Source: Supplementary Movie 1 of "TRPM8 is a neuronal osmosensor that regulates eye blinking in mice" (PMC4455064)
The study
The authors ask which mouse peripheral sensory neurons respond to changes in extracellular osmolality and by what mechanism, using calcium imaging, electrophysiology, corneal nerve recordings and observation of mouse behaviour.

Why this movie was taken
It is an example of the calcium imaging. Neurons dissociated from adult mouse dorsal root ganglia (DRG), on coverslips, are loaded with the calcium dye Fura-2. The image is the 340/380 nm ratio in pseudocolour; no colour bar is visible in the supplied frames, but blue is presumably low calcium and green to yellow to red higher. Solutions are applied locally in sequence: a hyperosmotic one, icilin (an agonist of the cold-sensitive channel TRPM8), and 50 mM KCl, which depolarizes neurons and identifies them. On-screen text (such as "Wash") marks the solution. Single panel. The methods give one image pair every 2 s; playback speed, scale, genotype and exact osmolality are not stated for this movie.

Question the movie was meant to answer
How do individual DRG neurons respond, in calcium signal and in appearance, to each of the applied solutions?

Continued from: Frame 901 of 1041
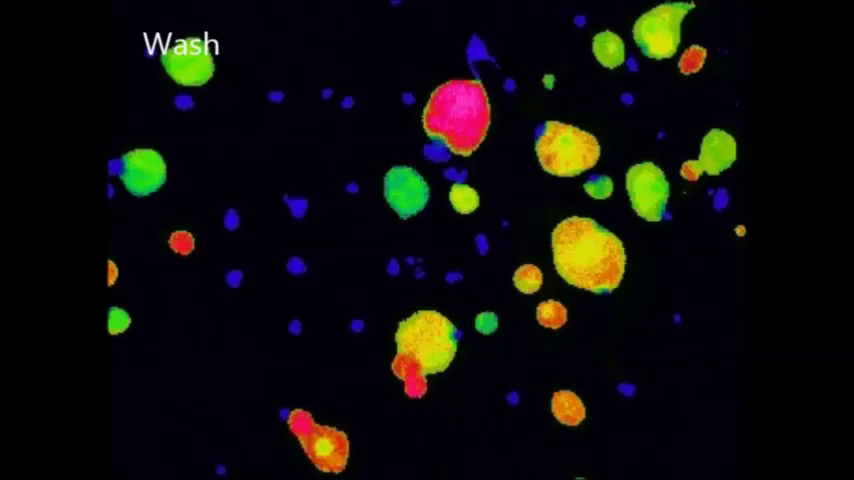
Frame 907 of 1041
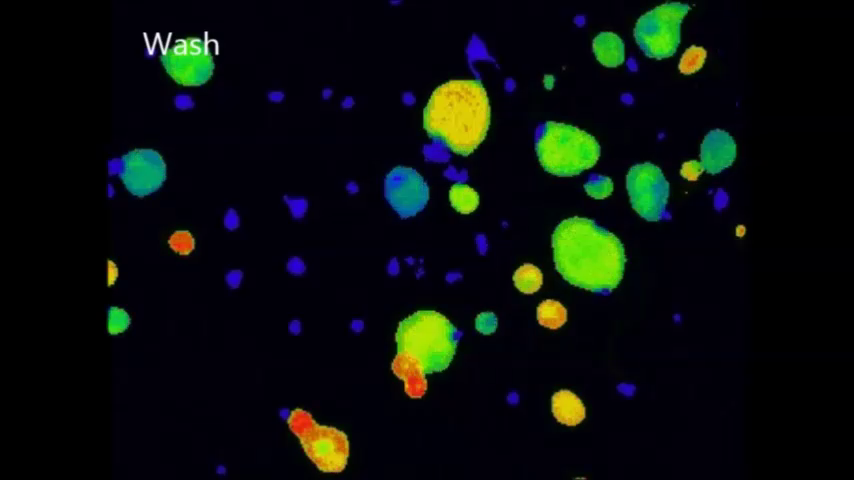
Most large neurons are now clearing calcium faster than most of the small ones. From similar Fura-2 ratios at 901, the largest soma falls well below its small neighbour by 907, although the two lie almost side by side, so uneven potassium washout is an unlikely cause. The uppermost central soma also leaves its near-saturated level, while the icilin responder and the lower pair's smaller partner decline only modestly. The lower pair's larger partner is an exception, declining least among the large somata, so size is not the whole explanation.

Because surface-to-volume ratio would favour small cells, fast-recovering large neurons probably have stronger uptake or extrusion, or small ones a lingering calcium source, such as mitochondria releasing their load. In rat sensory neurons, clearance of small loads by the plasma-membrane calcium pump did not differ between large and small cells (PMC3481352), so handling by mitochondria may matter more, although those loads were much smaller. Slow clearance in several small cells, including the icilin responder, makes lingering icilin less necessary to explain its earlier tail.

The lower pair's larger partner keeps its low centre, but that centre falls along with the surrounding cytosol, suggesting the probable nucleus exchanges calcium with it.

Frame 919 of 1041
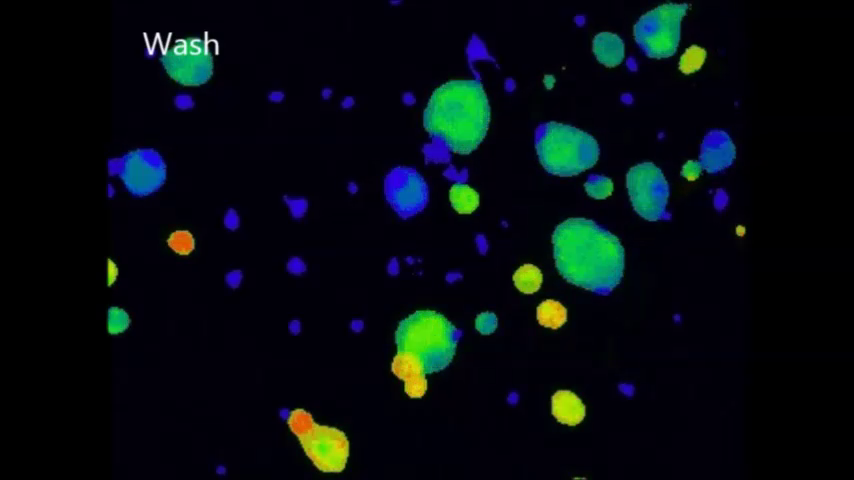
The large neurons are now well into recovery, while clearance in the small ones is splitting into fast and slow groups. The uppermost central soma drops to nearly the Fura-2 ratio of the largest soma, and two somata at opposite margins approach rest. Among small cells, the one beside the right-margin soma falls fastest, and the icilin responder also falls faster than most, while the isolated cell toward the left margin and one small cell beside the largest soma barely decline; the lower pair's smaller partner and several others lie between. My size-based contrast was therefore too simple: peak load, extrusion and mitochondrial handling probably differ between small-neuron types. The icilin responder's recovery from KCl is not unusually slow, so its earlier tail need not reflect generally weak clearance.

Several large somata are lowest at their rims, the reverse of early filling and consistent with export across the plasma membrane, although thin edges can also lower the ratio. Some also have rounded, off-centre low patches. If these are nuclei, simple lag would leave them higher than cytosol during clearance, so different dye behaviour or nuclear calcium is likelier.

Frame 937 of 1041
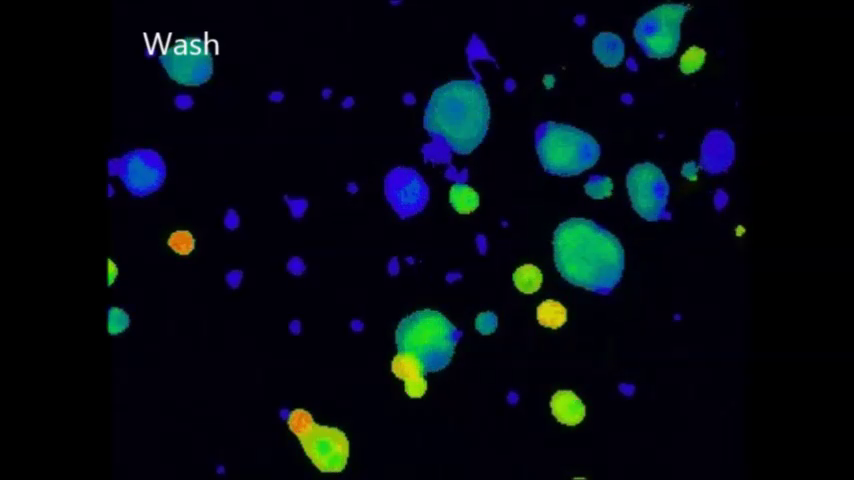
Recovery is slowing in many neurons as the wash continues, which suggests that the fast removal of the peak calcium load is giving way to a slower phase, probably extrusion opposed by mitochondria releasing what they took up. The largest soma loses little more of its Fura-2 ratio, whereas the uppermost central soma, slightly higher at 919, falls below it by about frame 925. Clearance therefore differs among large neurons too. The right-margin soma reaches rest or nearly so, and its small neighbour also falls steadily.

Of the two small cells beneath the large neuron, the outer one, which is the icilin responder, drops clearly while the one touching that neuron declines less, although their surroundings should be nearly identical. The isolated cell toward the left margin and the lower pair's smaller partner remain the highest, but the two small cells beside the largest soma are just as slow, having nearly stopped at lower levels.

A rounded low patch becomes clearer in the uppermost central soma, probably its nucleus. The lower pair's larger partner now shows two low patches, so a single nucleus no longer explains its interior neatly.

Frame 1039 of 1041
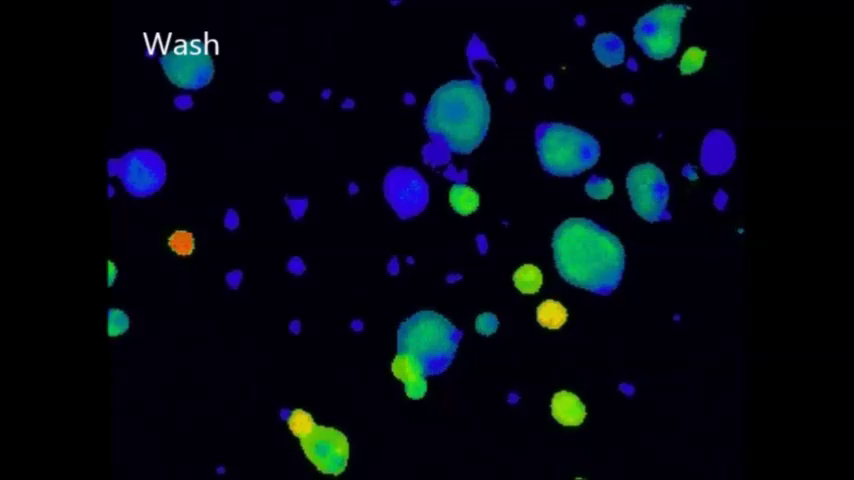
The neurons have settled into separate slow phases of recovery, and many still hold calcium above rest as the movie ends. The largest soma and its two small neighbours barely change their Fura-2 ratios, so calcium supply probably nearly balances extrusion, most simply through mitochondria slowly returning stored calcium. Residual entry is also possible. The right-margin soma is at rest, and its small neighbour completes most of its fall.

Both small cells beneath the large neuron, including the icilin responder, keep declining, as does that neuron. Their clearance therefore still works after all three stimuli. The lower pair's smaller partner also declines, though slowly.

The isolated cell toward the left margin stays high and even edges upward, suggesting continuing entry, prolonged mitochondrial release or weak extrusion. Early calcium overload is possible, but its retained dye and intact outline argue against gross membrane rupture.

Around frames 1003–1021 several cells of different sizes, most clearly the uppermost central soma, rise slightly together and mostly fall back. Such a shared step is more likely a brief solution or optical disturbance than coordinated signalling between separate neurons.

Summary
Sensory neurons keep cytosolic calcium low with pumps and exchangers, and each type admits calcium only to stimuli its channels detect. All cells began at a low Fura-2 ratio (frame 1). In hyperosmotic solution all the measured somata lost water: outline area fell from about frame 79, by 7–20% at its lowest, while the tiny bodies shrank little or not at all. One small cell attached to a large neuron shrank too and then raised calcium from about 133. Its signal held a plateau at 169–217, fell while the stimulus was still labelled, and reached rest by 313 in wash. The somata began to re-expand at 283–289, small ones faster than most large ones, and were close to their starting outlines by about 660.

Icilin strongly activated the same cell alone (from 403), suggesting functional TRPM8; it recovered by about 790. KCl then depolarized the culture: calcium rose from 829 in large and small neurons, often from the rim inward, probably through voltage-gated channels. Most of the tiniest bodies stayed low, as expected of glia or fragments. From about 895, wash ended calcium entry, and recovery was fast in some neurons but incomplete in many by 1039.

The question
The movie answers this for this one dish. One small neuron answers hyperosmotic solution moderately and transiently (133–313), icilin more strongly (403–511) and KCl. The other KCl responders show no visible response to the first two stimuli, although KCl shows that they are excitable and able to report calcium (829–901); rises below the bottom of the display range would be missed. The smaller partner of the lower pair had one faint, brief lift (55–73), before any shrinkage, so it was probably spontaneous.

The change in appearance is also clear. Shrinkage and re-expansion follow the osmotic step in all the measured somata and also in the responder, whose outline narrowed before its calcium rose. The interval is about nine images, or 18 s if each is one 2 s image pair. Since equally shrunken neurons stayed silent, volume loss alone is insufficient. One cell, exposed once and without a blocker or knockout, links osmotic and icilin sensitivity but cannot prove that TRPM8 carries both.

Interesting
1. The responder's osmotic calcium signal declines from about 223, while it and its neighbours remain fully shrunken. Its channels may desensitize or its firing adapt. The decline is clear, the cause uncertain. Patch-clamp recording with strong calcium buffering, during a verified osmotic step, would separate these.

2. Neighbouring neurons clear KCl-evoked calcium very differently: the isolated small cell stays high at 1039, while the right-margin large neuron is at rest. This could reflect subtype-specific extrusion, mitochondrial release or, in the isolated cell, early damage. The difference is clear, though saturated peaks may have hidden unequal loads. Mitochondrial uptake or plasma-membrane pump blockers, with subtype markers and a viability dye, would test this.

3. Many somata narrow again in KCl. Some lose 5–8% of their area between 823 and 829, before their ratio visibly rises, whereas the tiny bodies do not. Many remain narrower at 1039, including a few at or near resting calcium. If KCl was added without removing sodium, the solution would be hyperosmotic and could draw water out. However, the narrowing persists in wash, and raised calcium dims Fura-2 excited at 380 nm, so faint edges may simply drop out of the displayed outline. My confidence in the cause is low. Isosmotic KCl with calcium-independent volume imaging would decide.

